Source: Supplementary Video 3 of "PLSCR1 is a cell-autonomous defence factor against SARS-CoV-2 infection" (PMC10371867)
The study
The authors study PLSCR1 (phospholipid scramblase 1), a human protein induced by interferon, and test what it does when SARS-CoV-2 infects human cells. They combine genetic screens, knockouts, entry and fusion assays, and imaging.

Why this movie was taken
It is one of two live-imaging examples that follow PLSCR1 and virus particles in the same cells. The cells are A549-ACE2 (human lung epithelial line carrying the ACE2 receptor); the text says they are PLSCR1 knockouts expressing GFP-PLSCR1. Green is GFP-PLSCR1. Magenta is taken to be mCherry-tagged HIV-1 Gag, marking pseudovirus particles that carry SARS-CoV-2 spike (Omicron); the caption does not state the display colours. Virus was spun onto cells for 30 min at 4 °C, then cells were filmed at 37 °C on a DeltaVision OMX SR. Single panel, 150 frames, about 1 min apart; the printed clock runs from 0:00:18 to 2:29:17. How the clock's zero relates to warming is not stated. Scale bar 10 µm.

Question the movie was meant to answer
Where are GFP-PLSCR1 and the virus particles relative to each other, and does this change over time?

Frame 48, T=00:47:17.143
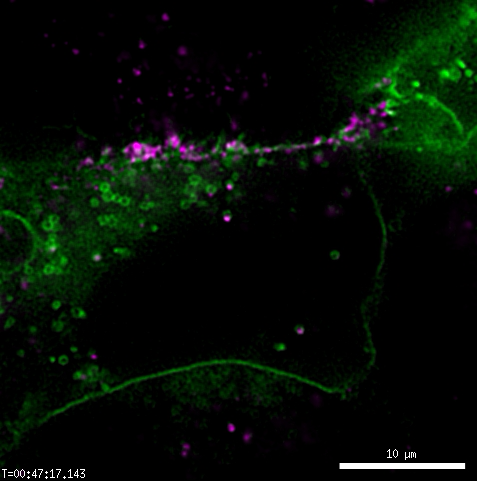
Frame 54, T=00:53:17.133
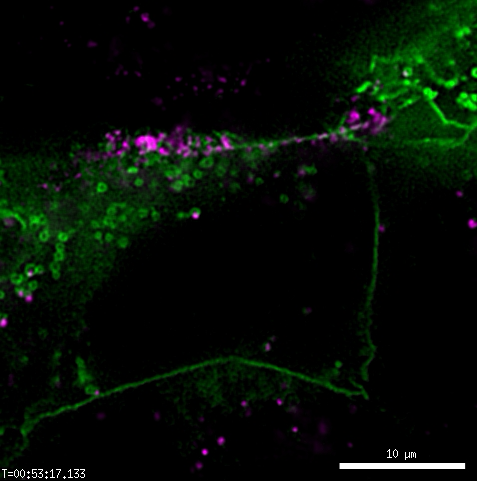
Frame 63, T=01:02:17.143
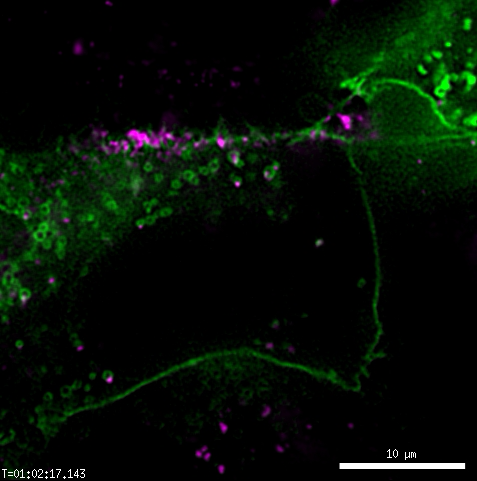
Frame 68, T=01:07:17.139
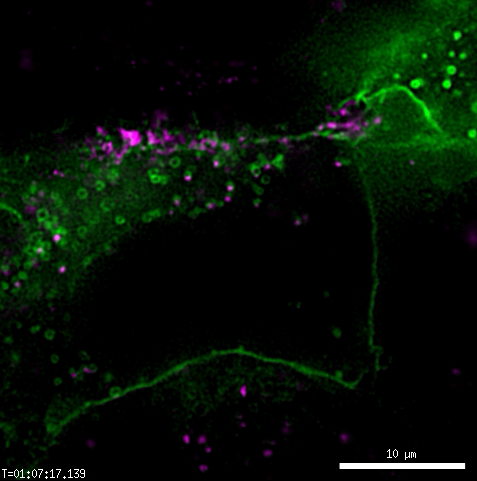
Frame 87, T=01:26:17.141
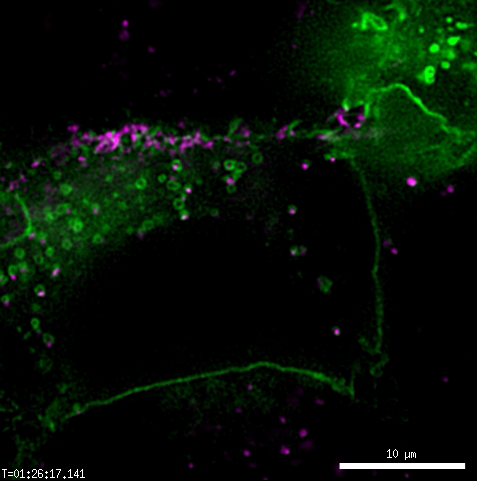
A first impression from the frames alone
Gag-bearing PLSCR1 vesicles seem spatially sorted: the thin-cytoplasm population looks mostly loaded, while the crowded field stays mostly empty. Seen: in the first half hour the few rings that reach the far side of the nucleus carry little or no Gag. From about frame 43, and clearly in frames 86-107 and 120-150, many of the rings there hold or abut a Gag spot, while many rings in the original field at the same times have none. The whole-cell rise in loaded share may therefore hide two populations. Inference: loaded endosomes may be sent along a particular route, may mature into a more mobile or peripheral class, or may simply form nearby from the right part of the loaded edge. None of these can be separated here. If real, position would predict cargo, which matters for where fusion or its block takes place.

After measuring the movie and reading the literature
Virus-loaded vesicles are commoner at one cell end
In the one cell counted, PLSCR1-coated vesicles beyond the nucleus carry virus marker about twice as often as those in the crowded field, but the change happens inside the field rather than at the nucleus, and thin cytoplasm in a second movie is not richer in loaded vesicles.

PLSCR1 marks many ring-shaped vesicles in this cell, and Gag-tagged pseudovirus gathers along its upper edge. The first reader saw that rings beyond the nucleus mostly hold Gag while the crowded field stays mostly empty, and suggested two spatially sorted populations.

The contrast is real in this one cell. Among clear rings in frames 43-150, 57% of 198 far-side detections and 30% of 1110 field detections were loaded, or 52% and 18% after correction for chance overlap. The far side was higher in 8 of 9 time blocks and in every ring-contrast bin. These are repeated views of fewer vesicles. 'Mostly' means just over half, and looser detectors give less. The early half hour is too sparse to judge: seven clear far-side rings, with Gag-bearing rings visible by eye nearby at about 8-12 min.

The nucleus is not where the change lies. The right end of the field is 41-64% loaded in 9 of 9 blocks, much like the far side, while mid-field is at chance level in all nine. On held-out blocks, a step about 6 um inside the field predicts loading better than one at the nuclear edge. I first read this as a smooth gradient. That is not established: it wins only when the far left of the field, itself 37% loaded, is left out. Thin cytoplasm is not the key either. The thin left part of the same cell is 26% loaded. In Video 4 the thin zone is 23%, within the range of its other zones, and above the rest in 3 of 10 blocks.

Far-side rings do differ in persistence. Only 6% have a ring in the same place a minute later, against about 30% at the field's tip and in mid-field. This fits the known split between a static endosome cloud and a mobile peripheral set, although vesicles leaving the plane would partly look alike. Loading does not clearly follow persistence: the tip is as loaded as the far side but as persistent as mid-field. Depth below the Gag-rich edge does not explain loading.

Seen: uneven loading along one cell. Untested: that the far side is stocked from the tip, that mid-field rings predate uptake, and why the tip is rich. The paper shows this cell in Fig. 4c, with its inset on the rich end, but I found no measure or mention of position. Three-dimensional imaging with endosome markers in more cells would be needed to go further.

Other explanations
1. Cargo-dependent routing, or maturation into a mobile class (about 12%). For: only 6% of far-side rings have a ring within 4 px a minute later (same-place null 3%), v 30% at the tip (null 9%) and 33% mid-field (null 10%). At 8-18 px far-side rings also exceed the null (27 v 12%, 71 v 46%), so some probably stay in plane and move, though exit from the plane is not excluded. Against: loading does not clearly go with it (8% of loaded v 2% of empty far-side rings persist; 34 v 26% at the tip), and the tip is as loaded but as persistent as mid-field.
2. Closeness to the Gag-rich edge (about 10%). Against: no steady fall with depth, and the poorest zone lies below dense Gag. Not tested with a local Gag map.
3. Haze, detection or focal-plane bias (about 13%). For: hazy field, dark far side, single plane. Against: survives strict rings and contrast bins; Gag is detected in the field by the shift control. Empty far-side rings out of plane cannot be excluded.
4. Few vesicles in one cell (about 5% that the contrast is chance within this cell; no claim about other cells).

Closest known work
Nearest: PMC4930482 (opened in passages): endosomes form a relatively immobile perinuclear cloud and a highly mobile peripheral set, and endocytosed cargo reaches the cloud over time. Same: a crowded persistent field and a sparse mobile set. Differs: no virus or PLSCR1. Left as new: only the loaded share of PLSCR1 rings by position in one cell.
PMC6347298 (opened in passages): pseudovirus and fluorescent IFITM3 endosomes imaged live in A549 cells; virus becomes trapped in IFITM3+ vesicles and a small peripheral set is less acidic. Loaded share by region not seen in the passages read.
PMC11486371 (opened in passages): PLSCR1 restricts spike-mediated entry; no vesicle loading by position in those passages.
PMC10371867: source paper (opened).
PMC12864862 (abstract only): perinuclear and peripheral lysosomes differ in acidity and mobility.

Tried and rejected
The loose detector (26-38% v 21-30%) was set aside because it admits haze peaks and border fragments, seen in crops. Blind hand scoring was abandoned because the background reveals the region. Nearest-neighbour tracks were implausible and are not used. My first claim of a smooth gradient was narrowed after the held-out test. A check gave no output and a check stopped on a coding error. Outlines and the nuclear edge were drawn by eye and interpolated; shifting the edge by up to 40 px keeps the contrast (53-56% v 28-33%).

